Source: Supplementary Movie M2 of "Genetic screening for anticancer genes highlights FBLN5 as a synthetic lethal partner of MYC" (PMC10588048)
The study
The authors screen human cDNAs for genes that, when overexpressed, affect the survival of transformed cells differently from that of normal cells. They follow up one gene, FBLN5, in COS-7 cells (SV40-transformed CV-1 monkey kidney cells) and in the untransformed parent CV-1 cells.

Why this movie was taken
It is the negative control in a set of three COS-7 movies (FBLN5, luciferase, tBID as positive control). COS-7 cells were co-transfected with GFP and luciferase plasmids at 1:4; the GFP plasmid is the transfection reporter. Left panel, labelled BF: transmitted light (the methods say phase contrast). Right panel, labelled GFP: GFP fluorescence, shown in grey. Live wide-field imaging at 37 °C and 5% CO2; the methods describe Z-stack time series and imaging from 8 h after transfection. The printed clock runs from 0 to 4780 min over 240 frames, about 20 min apart. Scale bar 50 µm.

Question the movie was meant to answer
How do the shape, number and GFP signal of COS-7 cells transfected with the control plasmid change over time, if at all?

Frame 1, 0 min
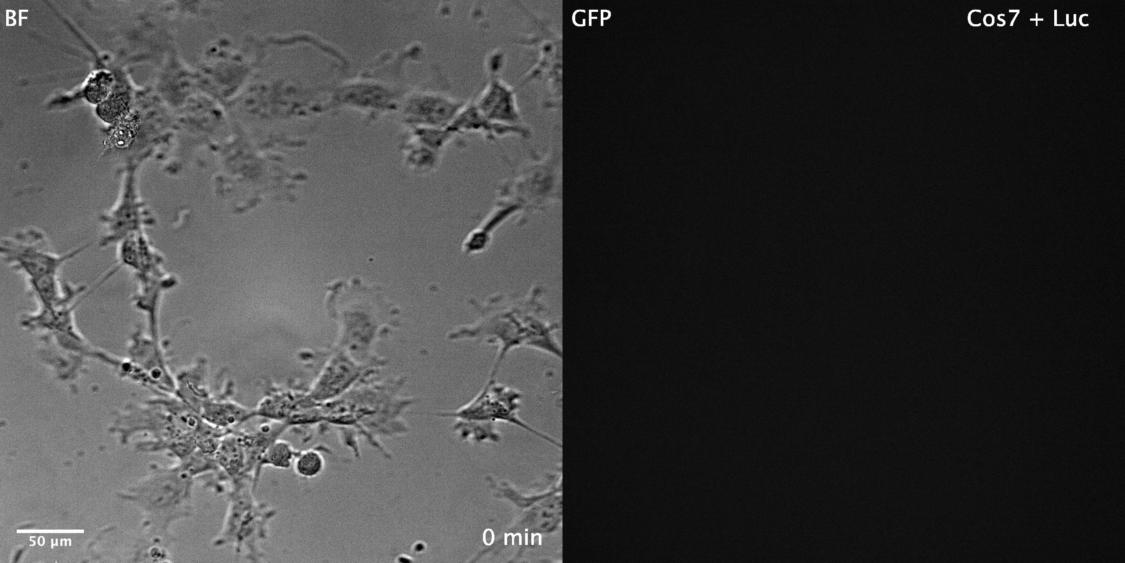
COS-7 cells are adherent, fibroblast-like monkey kidney cells transformed by SV40. Their large T antigen binds and disables p53 and Rb, so the cells keep cycling, and it can also amplify plasmids that carry an SV40 origin (whether these do is not stated). A transfected cell must bring plasmid into its nucleus, transcribe it, then translate and fold GFP, so fluorescence reports expression with a delay. At 1:4, most GFP-positive cells should also carry luciferase, an enzyme with no expected effect on survival. The movie therefore tests what transfection, foreign protein production and days of imaging do on their own, as the baseline for FBLN5 and the killer tBID.

At the start the cells are attached but sparse, joined into chains and a cluster with much free substrate left to grow into. Many have ragged, spiky margins and thin processes, which suggests partial retraction or incomplete spreading, probably from plating or transfection stress. A few are round, some of them dark and granular; these could be dying, poorly attached or, for the smoother ones, in mitosis, and one frame cannot decide. No cell shows detectable GFP, so the reporter has not yet accumulated above background, as is plausible if the clock starts about 8 h after transfection.

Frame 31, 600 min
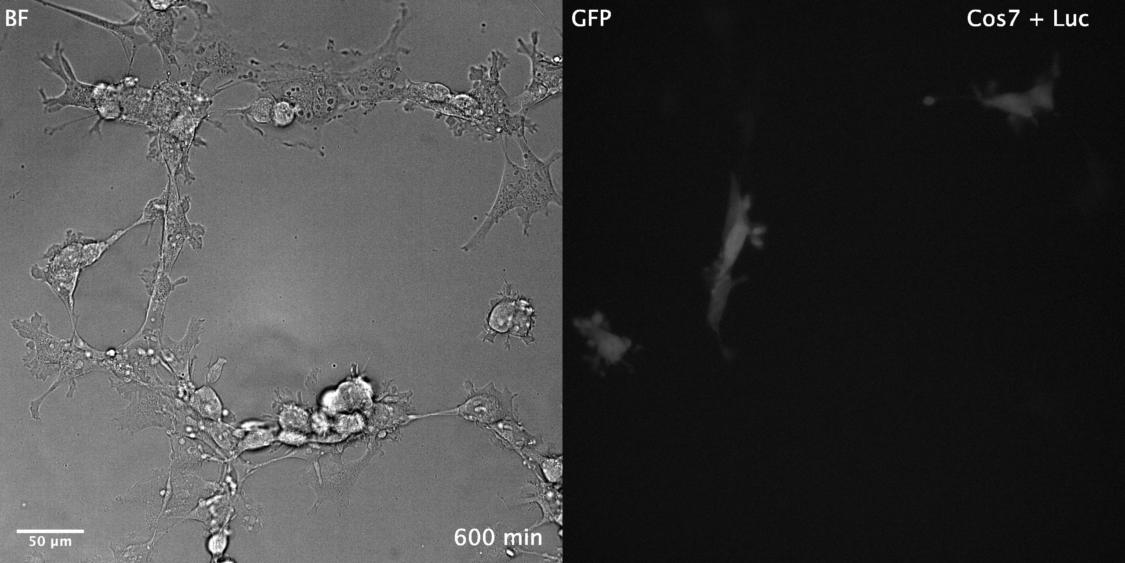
A few COS-7 cells have switched on the reporter and are accumulating GFP. A cell in the left-hand chain is detectable by about 60 min, a cell to its left by about 100 min, the upper-right pair by 150-200 min, and parts of the upper group faintly by about 500 min. The staggered onset probably reflects differences in when, and how much, plasmid reached each nucleus. The signal then climbs steadily, as expected when a stable protein is made faster than it is lost, and it fills cell bodies and thin processes like a soluble protein. These cells stay attached, and the chain cells elongate.

The culture is already dividing. Between 420 and 560 min at least four cells in the left chain, the upper group and the upper-right group round up and become pairs within one to two hours, so transfection has not stopped the cell cycle. In the lower cluster a cell that balls up at 500 min is a bright pair by 560 min, probably another division.

One cell without detectable GFP behaves differently: it loses its neighbours by 200 min and stays contracted for hours with short spikes, too long for mitosis, so stress or weak adhesion is likelier. The rest of the lower cluster bunches up around the pair by 600 min.

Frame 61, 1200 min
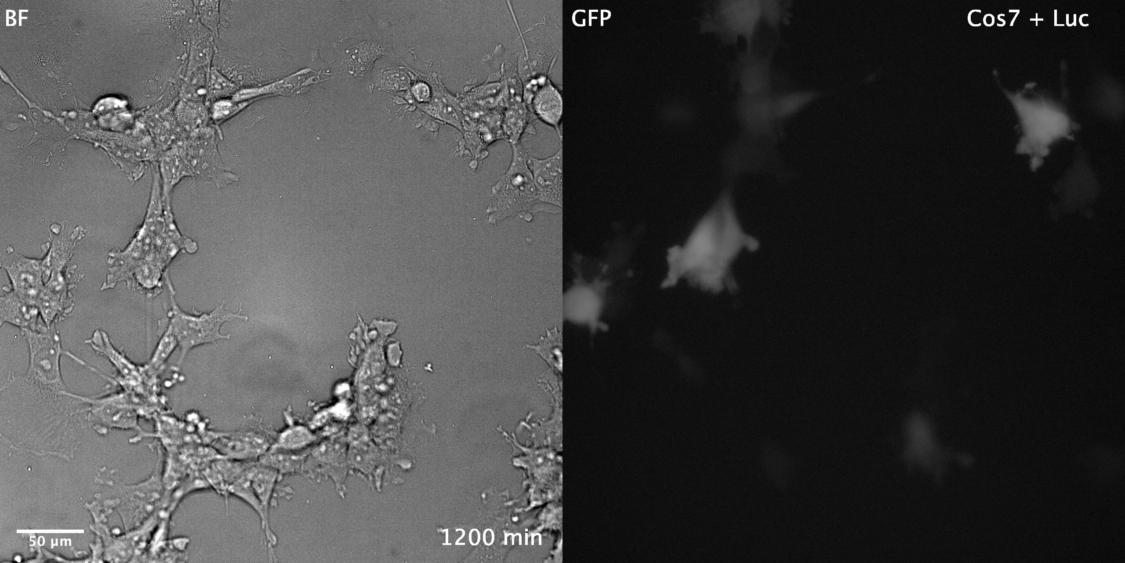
The COS-7 culture keeps dividing and re-spreading while GFP accumulates. A very large, flat cell in the upper chain rounds up at 780-820 min and by 840 min has cleaved into about six bodies at once; these settle into a row of small attached cells by 900 min. That is most simply a multipolar mitosis of an oversized, probably polyploid cell. In other cells, loss of p53 function makes such divisions of tetraploid cells more frequent (PMC3208627), and large T antigen disables p53 here. A neighbour with barely detectable GFP divides in two by 860 min. At the upper right, another cell is round at 1020 min, shows a bar of chromosomes across its middle by 1040 min and is a doublet at 1080 min, a clear metaphase and cleavage.

The contracted cells also recover: the bunched cluster flattens from its margins, and the isolated cell fans out by 1000 min and crawls out of view, so its long rounding was reversible.

Early expressers brighten and stay attached; the chain expresser shortens and broadens. The lower cluster becomes faintly GFP-positive by about 800 min. Plasmid can enter nuclei as they re-form after mitosis (PMC8776997), which may contribute, though late, weak expression would look the same.

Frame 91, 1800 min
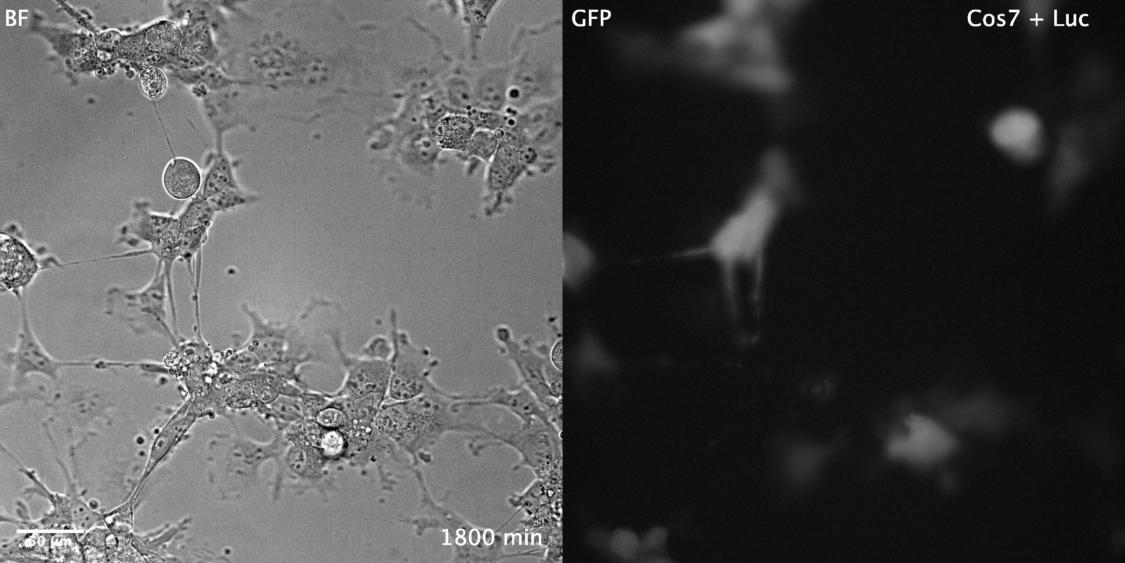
The COS-7 culture keeps dividing, and now a clear expresser divides too. At the upper right a weakly GFP-positive cell is round at 1360 min, shows a chromosome bar at 1380 min and is a doublet with two matching GFP bodies at 1400 min; elongated, attached cells lie there by 1500 min. Expressing GFP is therefore compatible with completing mitosis, at least at low levels. Two neighbours follow, paired by 1580 and 1640 min, and two cells of the lower cluster are pairs by 1700 min. The large, smooth round cell beside the upper chain at 1800 min may be entering mitosis.

The chain expresser narrows and stays tethered to neighbours by long, GFP-filled processes. These lengthen as the cell bodies separate, so they are probably retained contacts under tension rather than new outgrowth.

The upper-right and left-edge expressers become compact and rounded, the former over hours, too slowly for mitosis. They retain GFP, which argues against membrane rupture but not stress. One cell in the lower cluster rounds up by about 1320 min and is still round 8 h later, too long for an ordinary mitosis, so it is probably arrested or dying. Above the chain a round cell without GFP turns coarsely granular by 1700 min, also a likely death. GFP spreads to more of the upper group; the softer edges are defocus.

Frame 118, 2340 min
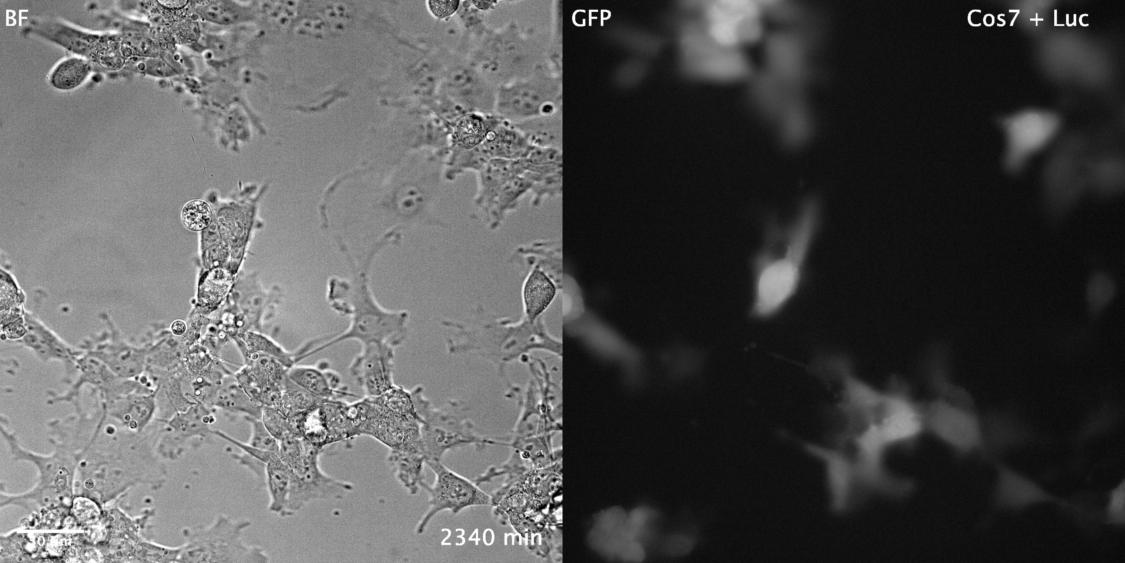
The control COS-7 culture is still dividing, remodelling and gaining expressers, with little sign of general toxicity. The smooth round cell beside the chain cleaves at 1820-1840 min, and its two daughters settle on the chain. The coarsely granular sphere next to them is a different cell: it was already granular at the upper group and arrives on the chain by 1840 min, probably loose and dying.

The weaker expresser at the chain's upper end is round at 2060-2080 min, a pair of GFP-positive bodies at 2100 min and two separate, elongating daughters by 2120-2140 min. One daughter moves with the upper group and the other with the chain, so this division is what breaks the link between them after 2160 min. Another weak expresser, on the lower cluster, is a pair by 2260-2280 min.

The chain expresser loses its sideways process by about 1900 min and draws in its lower tethers by 2080 min while moving toward the lower cluster, which supports retained contacts under tension. In the lower cluster, GFP becomes compact by 2240 min and branched by 2340 min.

The upper-right expresser grows a tapered extension, so its long rounding was at least partly reversible and my stress reading weakens. The refractile body in the lower cluster has now persisted about 17 h, so it is probably dying.

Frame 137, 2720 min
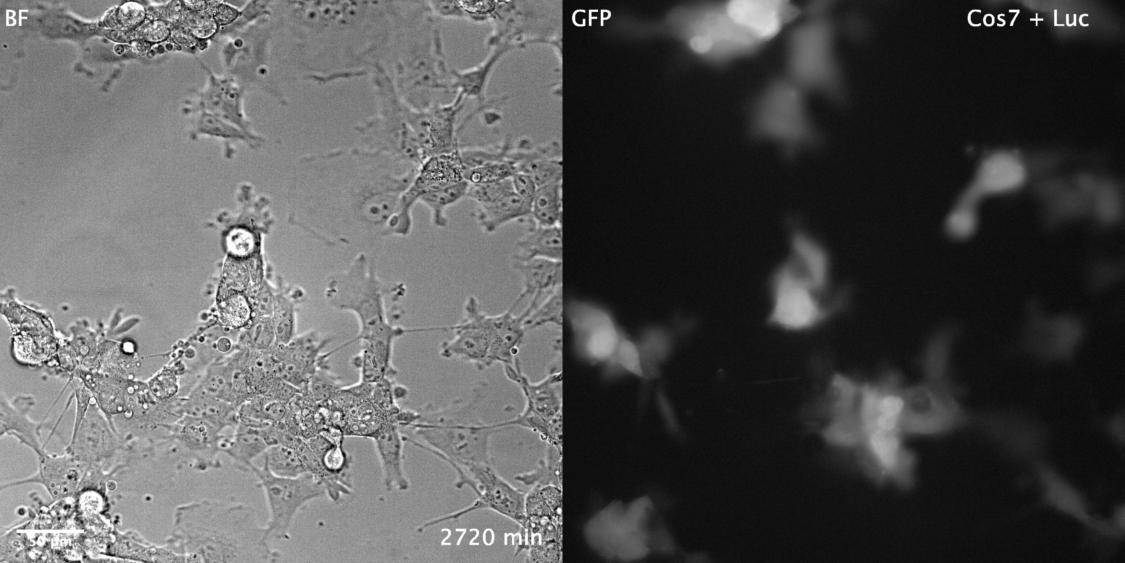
The control COS-7 culture is still dividing and closing ranks, but stress is clearer in some clusters. In the lower cluster, cells spread across the gap below the chain by 2460 min. A GFP-positive cell rounds there at 2460 min, gives way to small bodies at 2520 min and spread signal by 2600 min, probably a division, though blebbing could look similar. Above the upper-right group a cell without detectable GFP draws in at 2620 min, is a dumbbell at 2660 min and two process-bearing cells by 2720 min, consistent with cytokinesis.

Two expressers at the margin of the upper group round up and leave paired GFP bodies at 2380 and 2420-2440 min, so some of the rounding there is mitotic. From about 2500 min, however, the group becomes a crowded set of refractile cells that stay round for hours while keeping bright GFP, and one of its spread, GFP-positive members becomes separated below it. Their membranes probably still hold GFP, so I would not call this death. The left-edge expresser also stays rounded.

The upper-right expresser keeps its extension, whose tip swells by 2720 min, perhaps as cytoplasm collects there during retraction. The persistent refractile body pushes out a smooth, stalked sphere by 2560 min, suggesting late blistering of a dying cell.

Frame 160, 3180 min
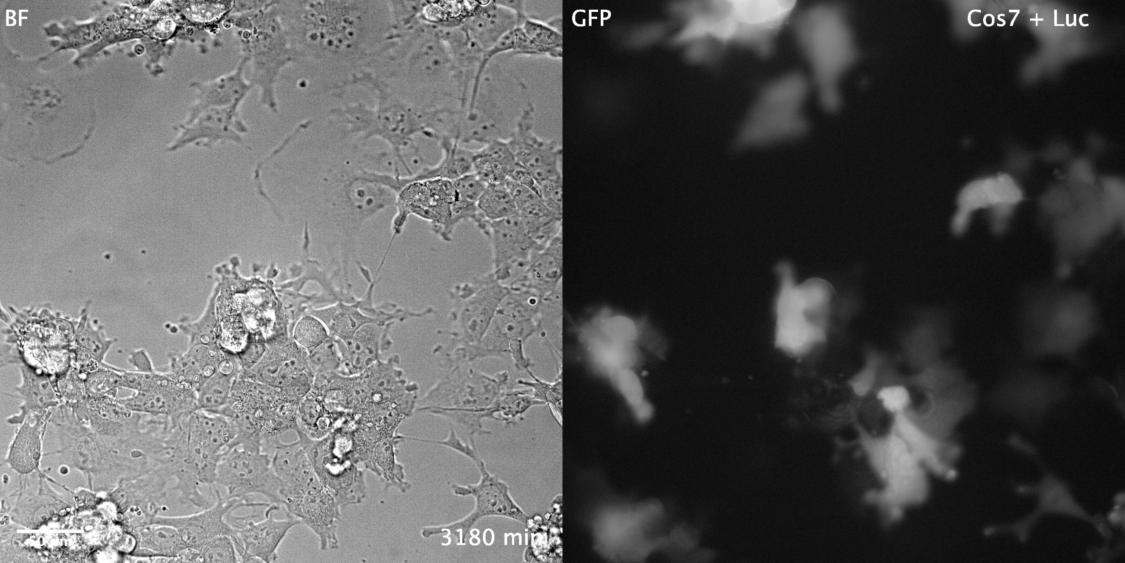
The control COS-7 culture keeps dividing and filling substrate, while rounded, probably dying cells collect on a few clusters. The separated GFP-positive cell below the upper group rounds by 2820 min, is a pair at 2880 min and has re-spread by 2960 min. It appears to be the daughter that moved to the upper group after the 2100 min division, so an expresser may have cycled in about 13 h. Its likely sister at the top of the chain becomes a GFP-filled sphere at 2920-2980 min and changes shape at 3000 min, probably also dividing although overlap hides the daughters. In the upper-right group a weaker expresser is round at 3000-3040 min and cleaves into two GFP bodies at 3060 min. A cell on the chain without its own clear GFP is round at 2800 min and paired at 2840 min. The lower cells close into a broader sheet.

The upper group's margins re-spread, so its contraction was at least partly reversible. The upper-right expresser shortens its extension and broadens, supporting retraction.

The chain shortens into a compact cluster of refractile bodies, and a faint GFP-filled bulge at its side by 3180 min may be a membrane blister. In the lower cluster, the stalked body becomes a string of irregular refractile pieces, strengthening the case for death there. A compact, bright GFP clump persists nearby while adjacent expressers extend branched processes.

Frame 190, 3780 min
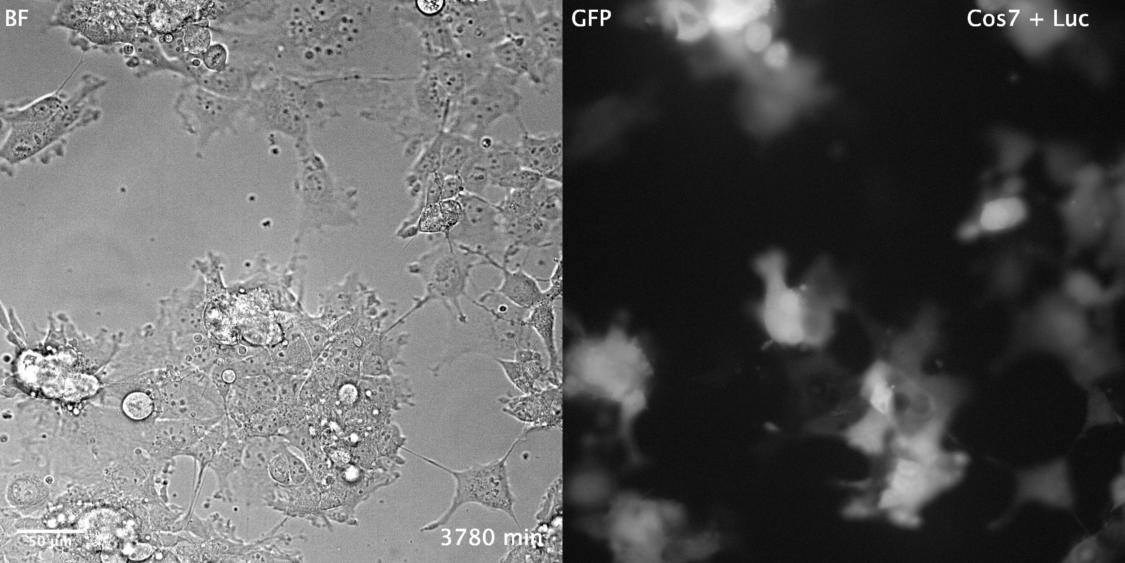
The control COS-7 culture keeps moving, dividing and closing its gaps. A flat cell that had been lying in the open space between the upper, lower and right-hand groups draws in to a spindle at 3580 min, rounds at 3600-3620 min, cleaves by 3660 min and leaves two attached daughters that spread below the upper group by 3780 min. At the upper left a faint expresser rounds at 3420 min, shows a chromosome bar at 3500 min, splits into two GFP-positive bodies at 3520-3540 min and re-spreads by 3620 min. Beside the upper-right expresser, a weakly fluorescent cell is round from 3260 min and a GFP-positive pair at 3340 min. Each rounding lasts roughly one to two hours, the time expected for mitosis, and the two expressers share their GFP between the daughters.

The persistent GFP clump in the lower cluster becomes angular and spreads by 3780 min, so that cell was probably contracted, not dying. The refractile pieces nearby scatter over intact neighbours, consistent with breakup of a dead cell. The chain expresser rounds for hours, then broadens its process, while the upper-right expresser shrinks to a compact oval, possibly stressed. A smooth, GFP-negative cell beside the left cluster draws in from about 3520 min and is still round at 3780 min, suggesting delayed mitosis or weak adhesion.

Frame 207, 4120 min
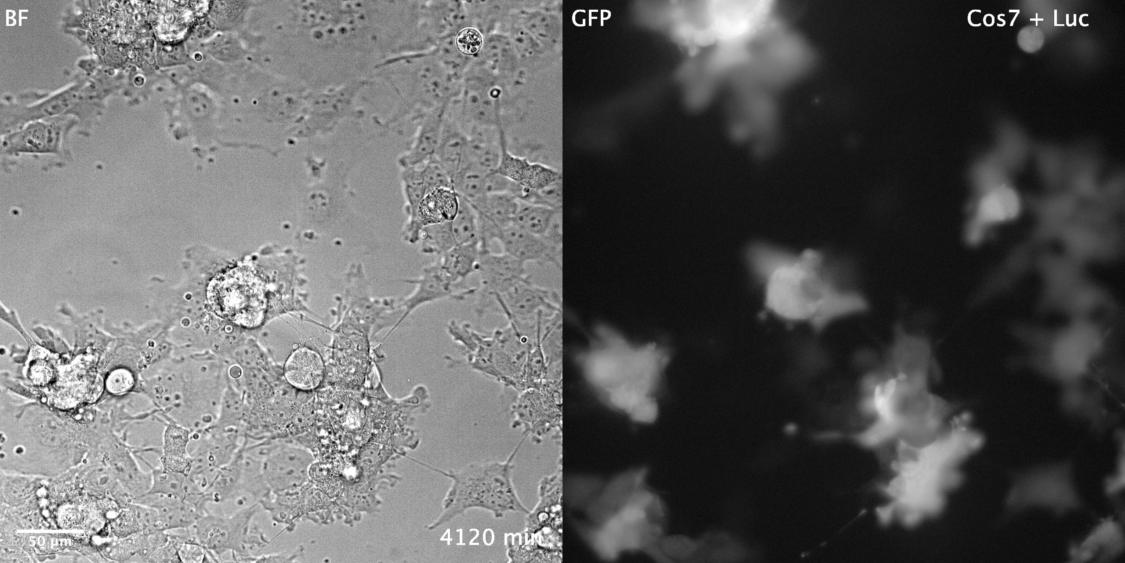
The control COS-7 culture keeps dividing and knitting its sheet together, while a few cells deteriorate. In the right-hand group a GFP-positive cell is round at 3820-3840 min and two bright bodies at 3860 min, and its weaker neighbour draws in from 3840 min and is a GFP-positive pair at 3920 min. The daughters flatten within about an hour, and those of the neighbour stretch toward the lower sheet. A third cell higher in the group is round at 4020-4080 min, a doublet at 4100 min and flattening by 4120 min. Cells carrying GFP therefore still complete cytokinesis nearly three days into imaging. In the lower sheet, a cell without clear GFP becomes a large sphere held by thin fibres by 4120 min, perhaps entering mitosis.

The sphere beside the left cluster has now been round for about 10 h, so ordinary mitosis is unlikely; arrest or dying fits better. Near the top, a round cell comes into view and is coarsely granular by about 3880 min while retaining GFP, probably dying with its membrane still intact. The chain expresser loses its upper process but extends a broad lateral one beneath refractile bodies, and the lower GFP clump stays spread despite small GFP-filled blebs nearby. Both suggest living cells.

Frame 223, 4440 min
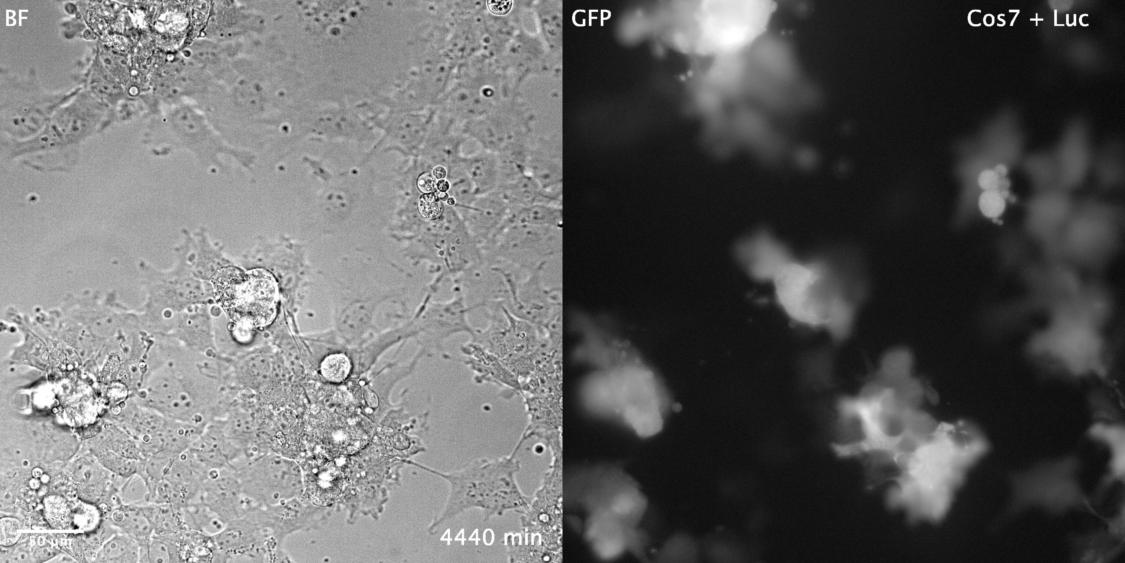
The control COS-7 culture goes on dividing, while one GFP-positive cell now dies in a recognisable way. In the right-hand group a compact expresser, intact at 4180 min, breaks out in lobes within one 20 min interval, and by 4380 min it has resolved into smooth, separate spheres that still hold GFP at 4440 min. Rapid blebbing followed by membrane-sealed fragments points to apoptosis rather than rupture. The granular cell near the top drifts behind the printed label and then the edge of view; its GFP still shows around the lettering at 4240-4300 min, so leakage is not shown.

In the lower cluster, the large sphere gives way to two bodies by 4160 min and flattens by 4220 min, confirming mitosis as the likelier reading. A weak expresser beside it rounds by 4340 min and is still a single refractile sphere at 4440 min, probably in mitosis; the lobes in its GFP come partly from overlapping cells. Its bright neighbour retracts a long process after 4360 min.

The long-rounded sphere beside the left cluster holds its smooth outline until 4180 min, about 11 h after it drew in, then abruptly becomes several irregular lobes by 4200 min. No spread daughters can be made out, which favours death after arrest over a very late division.

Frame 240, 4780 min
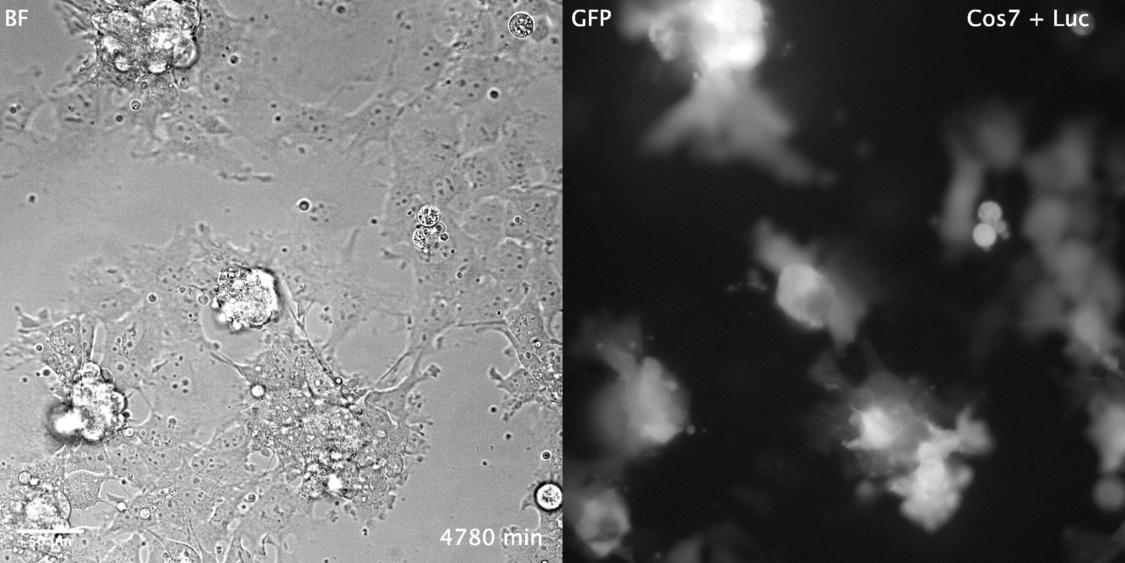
The control COS-7 culture ends largely attached, motile and dividing, with GFP retained and death still local. A second expresser now appears to die: at the lower right, a spread, weakly GFP-positive cell collapses within one 20 min interval, between 4560 and 4580 min, into a cluster of bright blebs. By 4660 min it is a single granular sphere that keeps its GFP and has not divided or re-spread by 4780 min. Sudden retraction with blebbing fits apoptosis better than mitotic rounding, although the edge of the field cuts it off.

Division continues beside it. At the upper right an oval cell at 4640-4660 min is a pair by 4680 min. In the lower cluster, the weak expresser that had rounded relaxes from 4460 min, forms smooth domes by 4500 min and has flattened with a ragged edge by 4600 min; this supports division, though daughters overlap. Its bright neighbour pushes out an arm by 4600 min and shortens it by 4780 min.

The apoptotic fragments stay fluorescent nearly 10 h after breakup, so their membranes remain sealed and neighbours have not visibly cleared them. A granular cell near the top still holds faint GFP. The chain expresser becomes more rounded within its refractile clump, possibly stressed. Overall, the control load is tolerated by most cells for 80 h.

